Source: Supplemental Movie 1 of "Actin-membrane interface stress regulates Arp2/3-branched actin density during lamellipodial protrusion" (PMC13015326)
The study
The authors use mouse fibroblasts with endogenously labelled Arp2/3 complex, which nucleates branched actin, to test how the substrate and mechanical conditions affect branched actin in cell protrusions.

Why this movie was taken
It is part of the basic description of cells on two coatings. This one shows fibroblasts on glass coated with poly-L-lysine, which holds cells by electrostatic attraction rather than by engaging integrins; the comparison movie uses fibronectin. The cells cannot make their own fibronectin (Fn1 disrupted by CRISPR). Single greyscale panel: Arpc2-mScarlet, a subunit of the Arp2/3 complex tagged at both endogenous alleles, so brighter signal means more Arp2/3 complex. Live confocal imaging, described in the text as roughly one hour after plating; no drug or stimulation. The printed clock, read as min:s, runs from 00:00 to 03:04 over 100 frames, about 1.9 s apart. Scale bar 10 µm.

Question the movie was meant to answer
How is the Arp2/3 complex distributed in cells on this coating, particularly near the cell edge, and how does that distribution behave over time?

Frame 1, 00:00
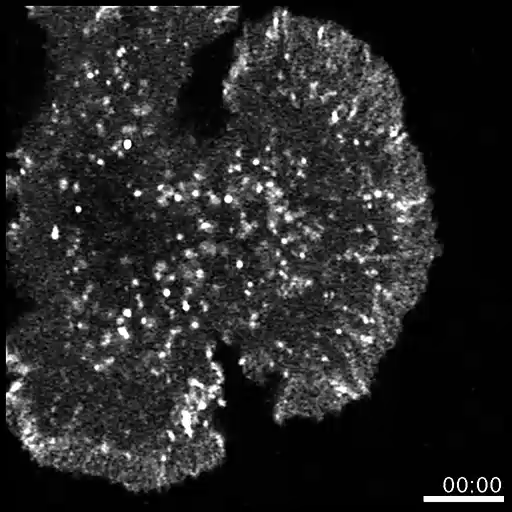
These fibroblasts push their edges outward with branched actin. In lamellipodia generally, Rac activates the WAVE complex at the membrane, WAVE switches on Arp2/3, and Arp2/3 starts new filament branches from the sides of existing ones. The branches push on the membrane while the network flows rearward and disassembles, so Arpc2-mScarlet reports where Arp2/3 is concentrated, though a single frame cannot separate active branching from recruitment alone. Poly-L-lysine holds the cells by charge, and without their own fibronectin they should have little integrin engagement, so the movie asks how Arp2/3 organises at the edge when that adhesive input is weak.

The cells have already spread into broad, fan-shaped lobes, separated by deep clefts; whether the lobes belong to one cell or to touching neighbours is unclear. Arp2/3 is enriched in a mottled peripheral zone several micrometres deep, rather than in a thin, continuous line at the membrane. Within this zone, brighter patches and short, roughly radial streaks suggest local dense networks, possibly ruffles or folds. The margin beside one cleft is especially rich in Arp2/3. Deeper in, discrete puncta are probably endosomal or endocytic actin sites, dimmer cytoplasm lying between them. Whether the edge is advancing, stalled or ruffling needs later frames.

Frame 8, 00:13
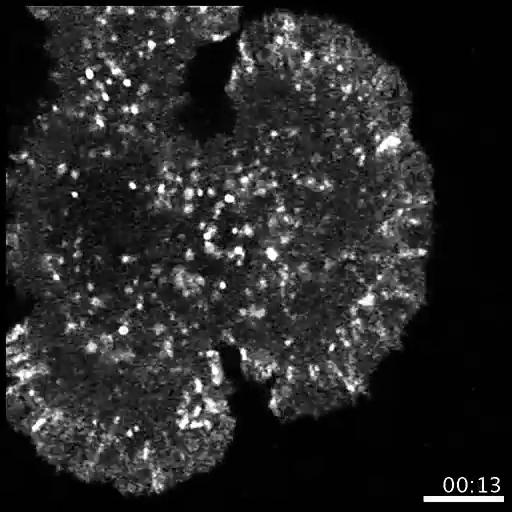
The lobes assemble Arp2/3-bearing network at their edges and slide it rearward far faster than the edges advance. Mottle and streaks in the outer 5 µm move inward at about 0.3 µm/s, slowing to about 0.2 µm/s 6–9 µm in. The flow points inward in every lobe while deeper puncta share no drift, so the cell itself isn't moving. Edge assembly must nearly match this flow, as expected if few integrins clutch the network to the glass, though adhesion isn't reported here. In rat fibroblasts on poly-L-lysine, flow was likewise uniform or gradually slowing, but only about 1.6 µm/min [PMC2535565].

On top of this flow, edges change locally. The lower lobe fills a small bay beside the cleft, moving out about 1.5 µm, and the upper lobe bulges into the other cleft. The large lobe's upper outer margin creeps outward while its middle margin slips back. The filled bay holds only moderate Arp2/3, so high Arp2/3 doesn't simply mark the fastest membrane.

Where two sectors of the large lobe meet, a streak thickens into a dense patch as the margin becomes notched: local branching, or network piling up in a fold.

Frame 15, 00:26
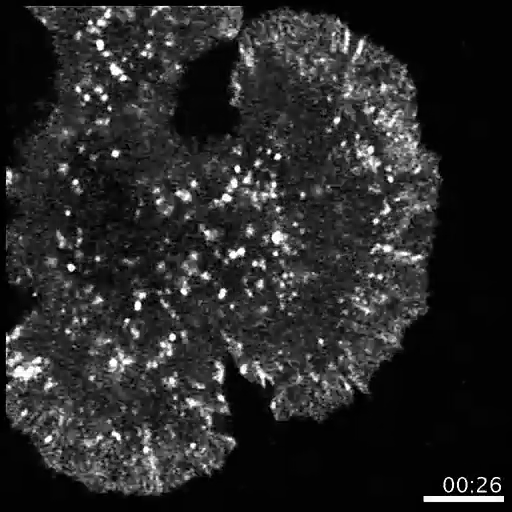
The large lobe resolves the notch between its two sectors while its network keeps sliding rearward. The dense Arp2/3 patch there breaks up within a few seconds into smaller spots, some lying 2–3 µm farther inward, while the margin bulges out a little over 1 µm and fills the gap. Flow of 0.25–0.35 µm/s carries material that far in about 10 s. Rearward transport of the patch, with fresh assembly at the edge, therefore explains both changes, although a ruffle flattening out could add to the advance. By 00:26, a broader, mottled Arp2/3-rich zone lies behind the new edge.

Protrusion is reversible elsewhere: the lower lobe gives back much of the bay it had just filled, and the bright patches behind that edge largely disappear. Meanwhile, radial streaks appear at the large lobe's upper margin, and those along the left margin condense into a dense patch. The streaks lie along the flow, as expected if dense network made at one edge site is drawn inward, though narrow folds would look alike. Weak anchorage could favour both the fast flow and the unstable edge, but this movie alone cannot show that.

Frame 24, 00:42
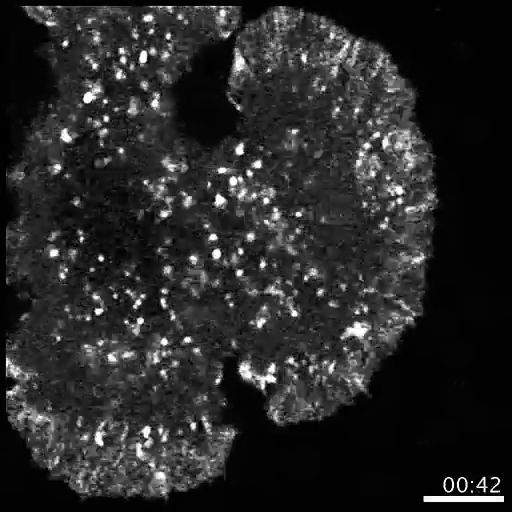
The cells keep rebuilding branched network at the edge and sliding it inward, so the large lobe gains almost no net ground, while the lower lobe edges forward by up to about 1 µm. Where the large lobe's two sectors meet, Arp2/3 becomes dense near the margin again by 00:33. By 00:42 the enriched area lies roughly 2–3 µm farther inward, as a loose ring of spots behind a smoother edge. That shift matches the rearward flow seen around it, 0.35 µm/s near the edge and 0.24 µm/s deeper in. Simple transport of a dense patch with its network is therefore the likeliest cause, with no need for a separately travelling fold.

The radial streaks at the upper margin lengthen until about 00:33, then fade, and the dense patch on the left disperses. In the lower lobe, streaks give way by 00:40 to a row of bright spots 7–9 µm behind the edge, marking the inner limit of its mottled zone. Network compacting as the flow slows could make them, as could collapsing folds or endocytic sites. Meanwhile, separate spots beside the lower cleft consolidate into one patch without obvious protrusion there.

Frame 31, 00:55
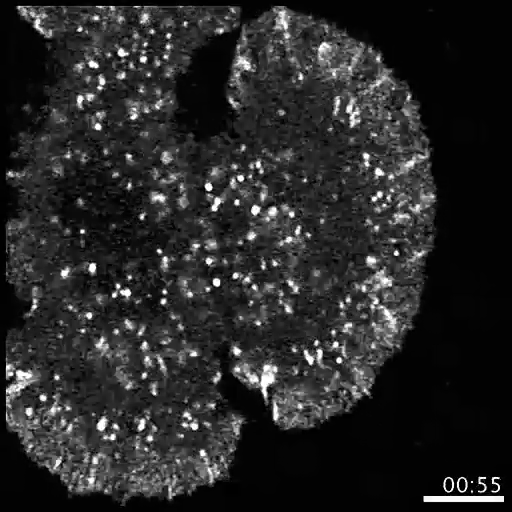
The flowing network forms compact Arp2/3 structures along its inner border while fresh streaks start at the edge. In the large lobe, the loose ring of spots disperses and leaves a few separate puncta at the border. The dense patch nearer the lower cleft breaks up by about 00:46, and bright spots later stand out along the border there. The lower lobe's inner row remains, becoming rounder, as radial streaks reappear at its margin.

The row lasts longer than its spots. Several can be followed moving from about 6 to 9 µm behind the edge in 7–13 s before fading, with others arriving behind them. It therefore looks like a place where incoming network condenses and then comes apart, as in lamellipodial disassembly; endocytic actin starting there is possible, but such spots would have to travel with the flow.

Net edge movement stays small and mixed: the large lobe's tip and the lower lobe's corner at the cleft each gain roughly 1 µm, while the large lobe's upper outer margin slips back slightly. Across that cleft, the consolidated patch extends into a streak along the margin, consistent with a fold or a locally dense edge network.

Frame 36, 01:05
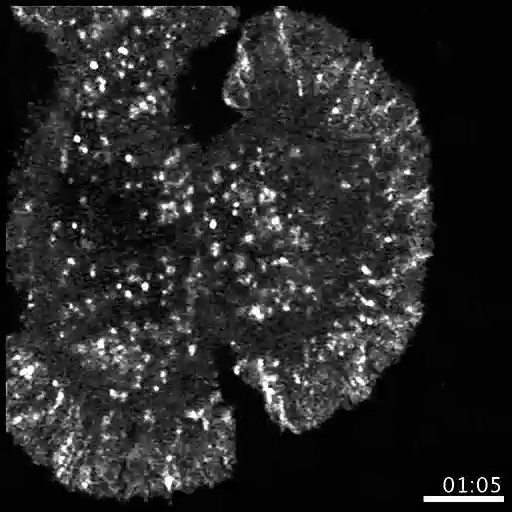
The cells carry compact Arp2/3 structures inward past the border of the peripheral zone, where they fade, while radial streaks sharpen nearer the edge. The lower lobe's row remains clear until about 00:59, then largely disappears except for bright spots beside the cleft. Having been visible since about 00:40, it was kept up for roughly 20 s by successive spots moving in, so it vanishes when the supply of new ones drops. The large lobe's cluster near the lower cleft breaks up at about the same time. Rearward flow itself does not pause, running near 0.36 µm/s close to the large lobe's edge and 0.2 µm/s deeper in.

Beside the lower cleft, the dense Arp2/3 patch redistributes into a nearly continuous band along the margin. A streak in the large lobe's upper part reaches inward to roughly 10 µm, far beyond a single adhesion-sized spot. It lies along the flow, so it may be dense network made at one edge site and drawn inward, or a fold. Neither needs net protrusion: the lower lobe's cleft corner gives back part of its earlier gain, and the upper cleft deepens slightly beneath an Arp2/3-rimmed bulge.

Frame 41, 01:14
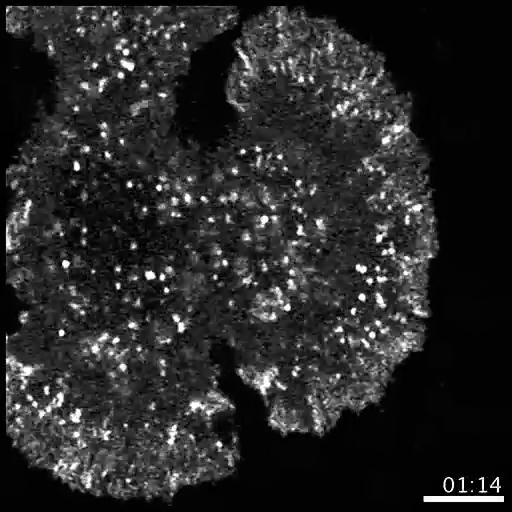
The large lobe pushes out its lower outer margin while compact Arp2/3 structures reappear along the inner border of its zone. That margin and the tip gain about 1–1.5 µm, and the rearward flow just behind slows from about 0.31 to 0.24 µm/s. Less slippage can turn assembly into advance, though this one case doesn't prove it. Streaks and loose clusters give way to rounder puncta, clear by 01:12, roughly 6–9 µm behind the edge, while the network outside them becomes more evenly mottled. The lower lobe did this around 00:40, so it recurs: flowing network condenses before disassembling, or endocytic actin forms there. The upper sector's long streak fades into many short radial dashes, and the upper outer margin below it slips back by about 1.3 µm.

Beside the lower cleft, the marginal band condenses into a thick patch by 01:10, then loosens around the cleft's inner corner. Across the cleft, the lower lobe's corner becomes enriched.

Deeper in, a bright patch opens into a mottled, roughly ring-like cluster about 4 µm across. A small dorsal ruffle, a macropinocytic cup or clustered actin-coated vesicles could all produce it.

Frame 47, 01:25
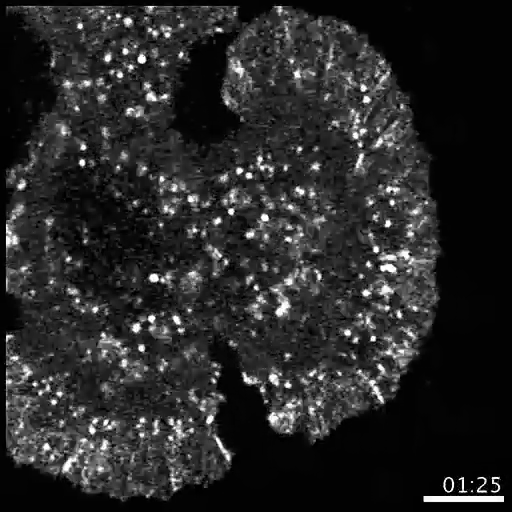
The lower lobe is reassembling its inner row of compact Arp2/3 structures. Radial streaks are present in its outer zone by 01:18, and by 01:21 spots line up about 9 µm behind the edge, where the first row sat. This recurrence after roughly 40 s at a similar depth argues for an inner boundary where the rearward-flowing network repeatedly condenses and comes apart, rather than random endocytosis. Streaks and spots coexist at 01:25, so they are not strictly alternating states.

The lobe's cleft corner withdraws by about 2 µm, mostly by 01:19, and its broad patch gives way to a thin streak along the retreated margin. Local Arp2/3 enrichment there did not sustain protrusion, though passive folding could also concentrate signal. Across the cleft, Arp2/3 thins along the margin but stays dense at the lobe's tip.

In the large lobe, long radial streaks replace the upper sector's dashes and dense patch. Its middle, lower outer and tip margins keep advancing, each gaining about another 1 µm, so the lower sector's protrusion is sustained rather than a brief bulge. The deeper ring-like cluster briefly shows a clear centre at 01:21, then breaks into patches; a cup or vesicle cluster remains possible.

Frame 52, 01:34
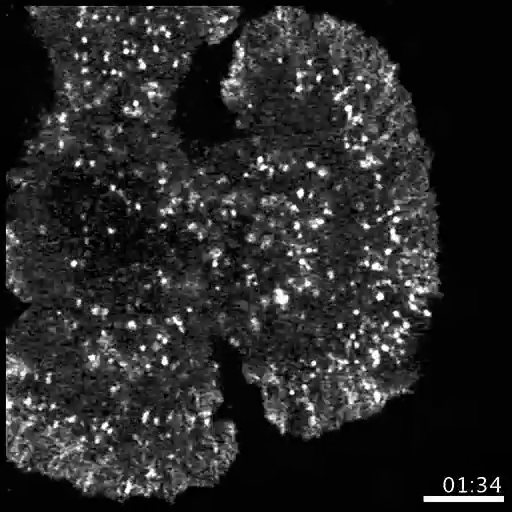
The large lobe now shows compact Arp2/3 puncta where its upper and lower outer sectors carried radial streaks. Network flows inward throughout at about 0.34 µm/s near the edge and 0.24 µm/s deeper in, so streaked material has time to move several micrometres toward the border; some may condense into these spots there. The upper sector's long streaks lose definition by 01:31, and by 01:34 puncta line its inner border. Lower down, a streak reaches the margin and hooks along it at 01:29, then fragments by 01:31. Puncta then cluster behind a corner that has pushed out about 2 µm, the latest step in this sector's advance. This new corner is strikingly poor in Arp2/3, so the membrane may have advanced by unfolding or pressure, or over a thin, sparse network; dilution in a thin edge could also lower the signal.

Beside the lower cleft, the lower lobe's thin marginal streak lasts until about 01:29, then disperses as the corner re-expands roughly 2 µm into a rounded, mottled bulge. That fits a fold releasing stored membrane, though renewed branching could drive it too.

Deeper in, patches from the former ring-like cluster give way to one compact spot by 01:31, compatible with a closing cup or gathering vesicles.

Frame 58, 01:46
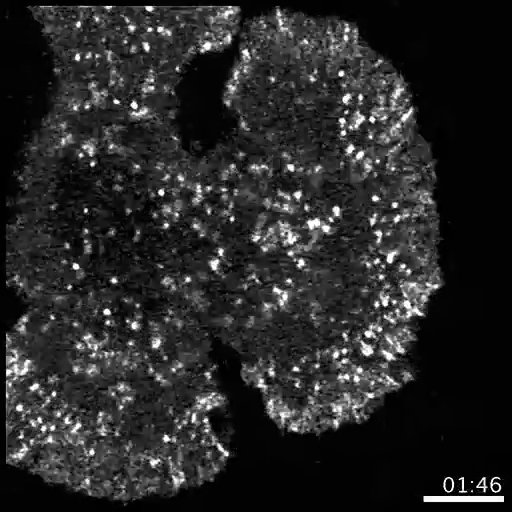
The large lobe gathers its lower-sector puncta into an orderly arc, then loosens it. Between 01:36 and 01:42 they brighten and align along the inner border, roughly 1–2 µm apart, some elongated toward the edge. By 01:46 the arc is looser and streaks fill the zone outside it. The puncta travel inward at about 0.2 µm/s, the same as the surrounding network, so they are probably dense knots built into that network and replaced by later arrivals. Regularly spaced folds swept in with it would look similar; endocytic sites anchored to the substrate would not travel this way.

The outer corner, poor in Arp2/3 when it advanced, stays faint until about 01:42, then becomes enriched as its tip slips back about 1 µm. Here Arp2/3 builds up after extension, consistent with late recruitment or membrane crumpling.

Beside the lower cleft, the smaller lobe's bulge smooths out by 01:40, then hollows after 01:44, leaving a dark bay rimmed by Arp2/3: another reversal with signal concentrated at a retreating edge.

Deeper in, the compact spot persists until about 01:44, then fragments, while a separate mottled, ring-like cluster about 4–5 µm across forms nearby; these transient assemblies evidently recur.

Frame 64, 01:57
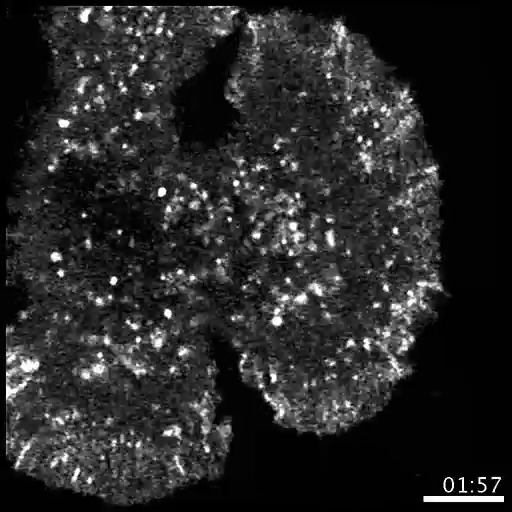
The cells carry off their compact Arp2/3 arrays and return to streaks. In the large lobe's lower sector, the arc of puncta thins from about 01:51 as spots keep moving inward and fade, leaving a finer mottle toward the lobe's tip, a radial streak at the outer corner and brighter streaks along the cleft margin. The lower lobe likewise replaces many puncta with short radial streaks near its edge by 01:53, and streaks sharpen at the large lobe's upper margin. These streaks start near the edge, while spots were fading at the inner border. That fits fresh dense network entering the flow, though renewed folding is possible.

The lower lobe's rimmed bay fills by about 01:51, and its corner swells outward with only moderate Arp2/3. Having formed and filled within about 10 s, the bay again suggests rapid release of folded membrane or renewed protrusion, rather than steady advance.

Deeper in, the mottled ring-like cluster resolves into separate puncta, while a patch closer to the lower cleft spreads, then condenses into a short chain with one compact spot from 01:55. Clustered actin-coated vesicles fit both, but cup closure remains possible.

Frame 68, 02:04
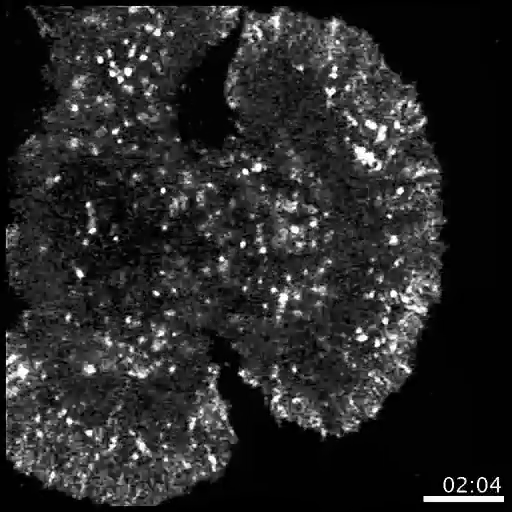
The large lobe's upper sector is concentrating Arp2/3 at the inner border of its peripheral zone. Scattered spots there gather from 01:59 and by 02:02 form dense clumps up to about 3 µm long, roughly 8 µm behind the edge, while the outer margin gains up to about 1 µm. The clumps are fed by moving material: individual spots brighten as they reach the border, travel about 2 µm farther inward and fade, while new ones brighten behind them. Slowing, compacting network or branching switched on at that border would fit. The clumps grow while the lower lobe becomes finely mottled by 02:00, then streaked, so the sectors cycle out of phase. That argues against a focus shift as the sole cause.

Beside the lower cleft, the large lobe's Arp2/3-rich band becomes a thin strip with a dark notch behind it, then mostly vanishes by 02:02 as the margin recedes about 1 µm, consistent with a narrow fold being withdrawn. The opposing corner rounds out slightly.

Deeper in, the compact spot is gone by 01:59. The chain condenses into a patch by 02:00, then weakens by 02:04, another short-lived assembly, possibly of clustered vesicles.

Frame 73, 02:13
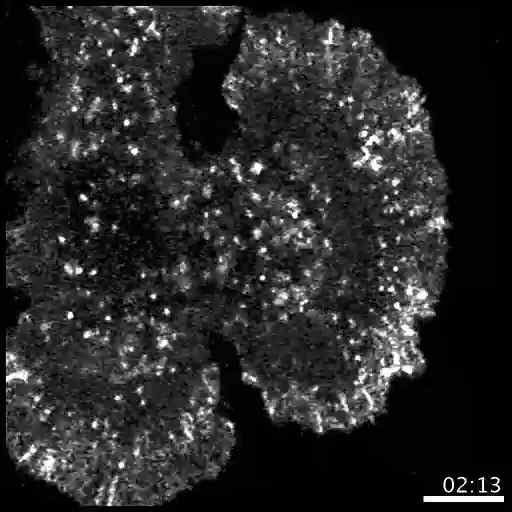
The large lobe's lower outer sector is buckling, and Arp2/3 concentrates where the edge retreats. From 02:08 the smooth margin breaks into two notches, each pulled back about 1–1.5 µm, with a small lobule pushed out about 1.5 µm between them. A thick, bent Arp2/3 band forms at the lower notch by 02:10 and turns along the lobule's base by 02:13, while the lobule's tip starts more modestly enriched. Crumpling or folding of the retracting edge would explain this best, though local branching may be reinforcing it.

The upper sector's clumps break into puncta by 02:08, forming a bent chain by 02:13 at the same depth. The puncta still move inward with the network as others brighten behind them, so the border persists while its structures are continually replaced. Radial streaks meanwhile sharpen at the large lobe's tip and at the lower lobe's outer edge, again out of phase with the upper sector.

Deeper in, the weakening patch opens into a ring-like cluster by 02:08, condenses around 02:10, then spreads: a possible cup or vesicle cluster.

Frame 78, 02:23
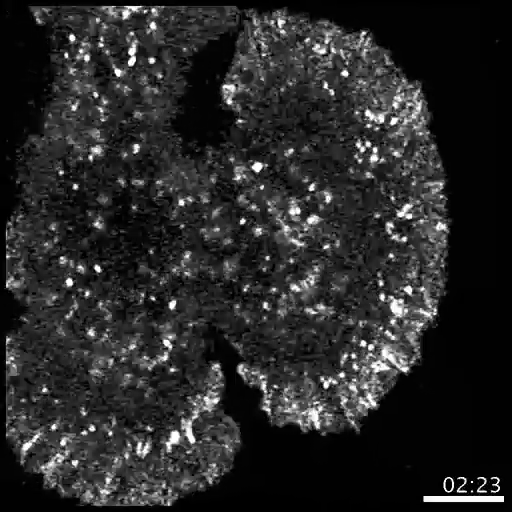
The large lobe is flattening its buckled sector from both sides, showing that the buckle was local and quickly reversible. The upper notch fills by about 1.2 µm, mostly by 02:21, and the lower one by less, while the lobule between them draws back by up to about 1.4 µm and blends into a smoother margin. The thick Arp2/3 band at the lower notch shrinks to a short oblique streak by 02:23. That supports crumpling that relaxes, although fresh branching could have pushed the notches out.

The upper sector's bent chain separates into rounded puncta by 02:19, still at the inner border, as streaks sharpen outside them. Puncta and streaks can therefore occupy different depths at once. A new group of puncta forms along the middle sector's border by 02:23.

The lower lobe loses its long edge streaks after 02:21, leaving compact spots and short streaks 7–8 µm inward. An Arp2/3-rich band follows the cleft and crosses the base of its corner, while the slightly expanded corner stays only finely mottled: probably a fold behind a thinner protrusion.

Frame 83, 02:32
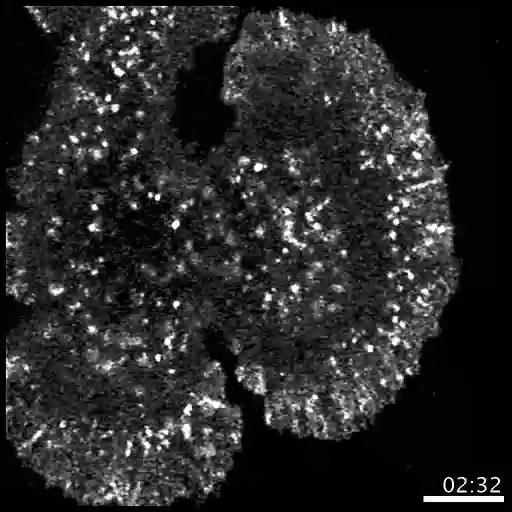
The large lobe is pushing out its middle and lower margin as its Arp2/3-rich zone becomes patchier. The bulge gains up to about 2 µm in 9 s, fastest after 02:26, and remains poor in signal at its rim. This rate, roughly 12 µm/min, is within reach of assembly alone, because the network in this sector already slides rearward at a similar speed. That flow has slowed from about 0.3 to 0.2 µm/s, so part of the advance may be assembly that now slips back less. Released membrane folds or pressure could add to it, and total Arp2/3 cannot apportion them. The remaining notch fills and its oblique streak disappears by 02:28, supporting relaxation of the buckle.

Behind this margin, clumps give way to a line of rounded puncta at the usual inner border by 02:30. Farther up, a streak about 6 µm long forms by 02:32 and ends in a point projecting past the edge, probably a fold, although a filopodium-like bundle is possible.

In the lower lobe, Arp2/3 behind the corner thickens into a zigzag band by 02:26, then fragments into clusters. Short streaks return outside it by 02:28, again showing both forms at different depths.

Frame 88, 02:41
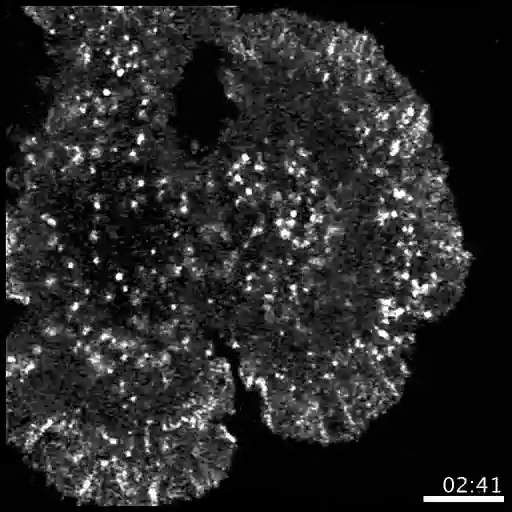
The large lobe is buckling again beside its advancing bulge, with Arp2/3 gathering where the edge gives way. The middle margin pushes out another 1–1.5 µm, while the margin just below caves in, mostly after 02:38, leaving a rounded lobule with a sharp lower corner. Clumps join into a band along the lobule's base at 02:39 and condense by the new notch by 02:41, while the lobule's tip stays sparse. This repeats the 02:13 pattern and again fits crumpling between unequally moving sectors, though local branching may reinforce it. The long streak higher up loses its projecting tip early and breaks up by about 02:38, which favours a fold over a stable bundle.

At the upper cleft's mouth, opposing margins close the gap from about 02:38, by contact or overlap; fusion cannot be inferred. The lower lobe's corner indents from 02:36, then partly refills with an Arp2/3-rich rim, as radial streaks return at its outer edge.

Deeper in, a curved patch resolves into a ring of puncta, more like clustered vesicles than a smooth cup.

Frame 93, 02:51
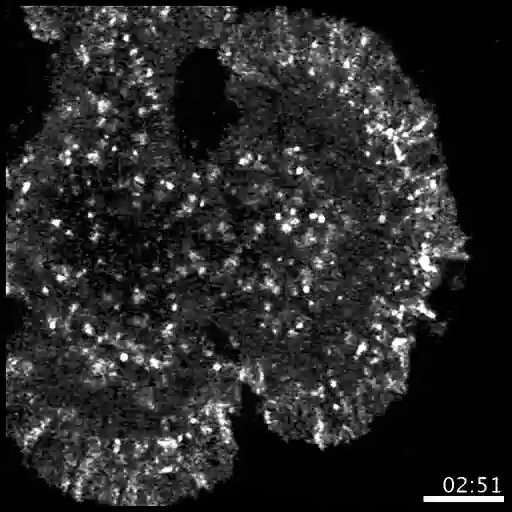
The large lobe is losing its newest lobule from the imaged plane, probably because that weakly anchored membrane lifts off the poly-L-lysine and folds up as a ruffle. The lobule dims from about 02:45 and is nearly dark by 02:49, leaving a bay roughly 4–5 µm deep. Faint traces persist near its former rim, which argues for lifting over simple retraction, though very sparse Arp2/3 could look similar. An Arp2/3-rich streak appears at its upper flank at 02:43, lengthens, and another sharpens at its lower flank by 02:47. By 02:51 a dense spot sits at the bay's upper inner corner. Folded membrane at the hinges would concentrate signal this way, though new branching could contribute.

In the upper sector, clumps become crossing streaks by 02:51, reversing the usual streak-to-spot order. The large lobe's tip carries a radial streak from 02:43 to 02:49, then shortens it.

Across the lower cleft, Arp2/3-rich margins meet by about 02:49, enclosing a small gap, while the upper cleft stays closed: persistent contact or overlap.

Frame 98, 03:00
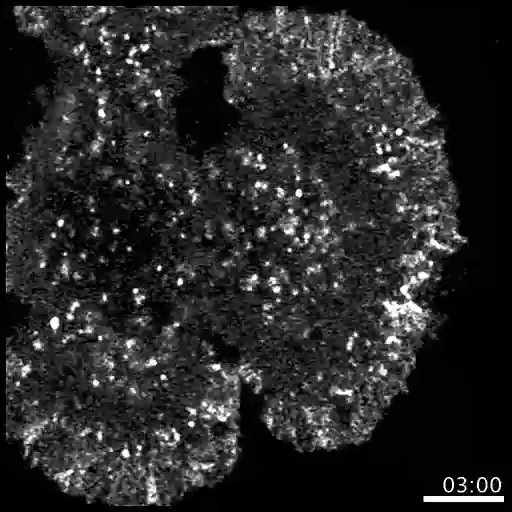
The large lobe's vanished lobule comes back into the imaged plane, which strengthens the idea that it had lifted or folded rather than fully retracted. Dim, finely mottled Arp2/3 refills most of the 4–5 µm bay between about 02:52 and 02:56, too fast for ordinary lamellipodial growth but easy for membrane settling back onto the poly-L-lysine. The recovery is only partial: by 02:58 the upper part darkens again, leaving a shallower bay with faint traces, so this membrane is probably flapping.

Along the lobule's base, Arp2/3 joins into an irregular band by 02:56, then thickens at the lower hinge into a patch roughly 5 µm wide by 03:00. Folded membrane would explain this, but its growth over several seconds leaves room for new branching.

The upper sector's crossing streaks resolve into puncta and a clump at the inner border, restoring the usual order. Elsewhere, long radial streaks appear at the large lobe's upper margin from 02:58 while its tip loses its streak, so sectors remain out of phase.

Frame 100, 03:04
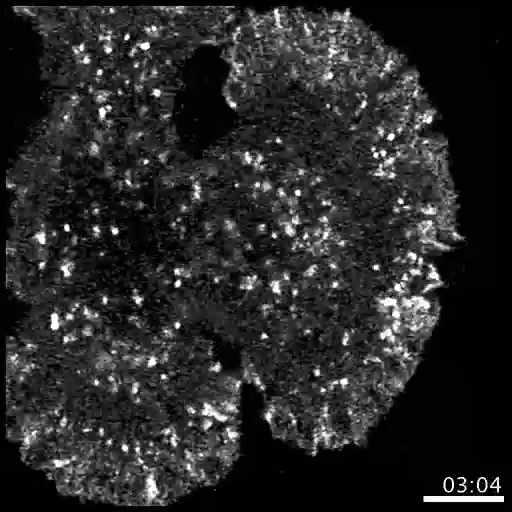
The large lobe is resettling its folded sector. The dense Arp2/3 patch at the lower hinge spreads toward the edge, and the margin outside it becomes smooth and well defined by 03:04. Farther up, the irregular band breaks into puncta, while an Arp2/3-rich point rims what is left of the bay. This fits folded membrane opening partly back onto the substrate, with new branching still possible.

Instability moves elsewhere at once: the upper outer margin, streaked at 03:00, is notched by about 1 µm at 03:04 with a bright spot beside it, and the far upper-left edge withdraws roughly 2 µm, mostly after 03:02. Long streaks at the upper margin fade as streaks return at the lobe's tip.

Over three minutes, these cells show no steady Arp2/3 line at the membrane. Arp2/3 instead fills a deep peripheral zone that flows inward at 0.2–0.3 µm/s throughout, while much of the large lobe's outer margin gains 2–4 µm, about 1 µm/min. Most of the assembly implied by that flow is therefore spent on rearward slippage. Weak integrin anchorage is a likely reason, but only comparison with other coatings can test that.

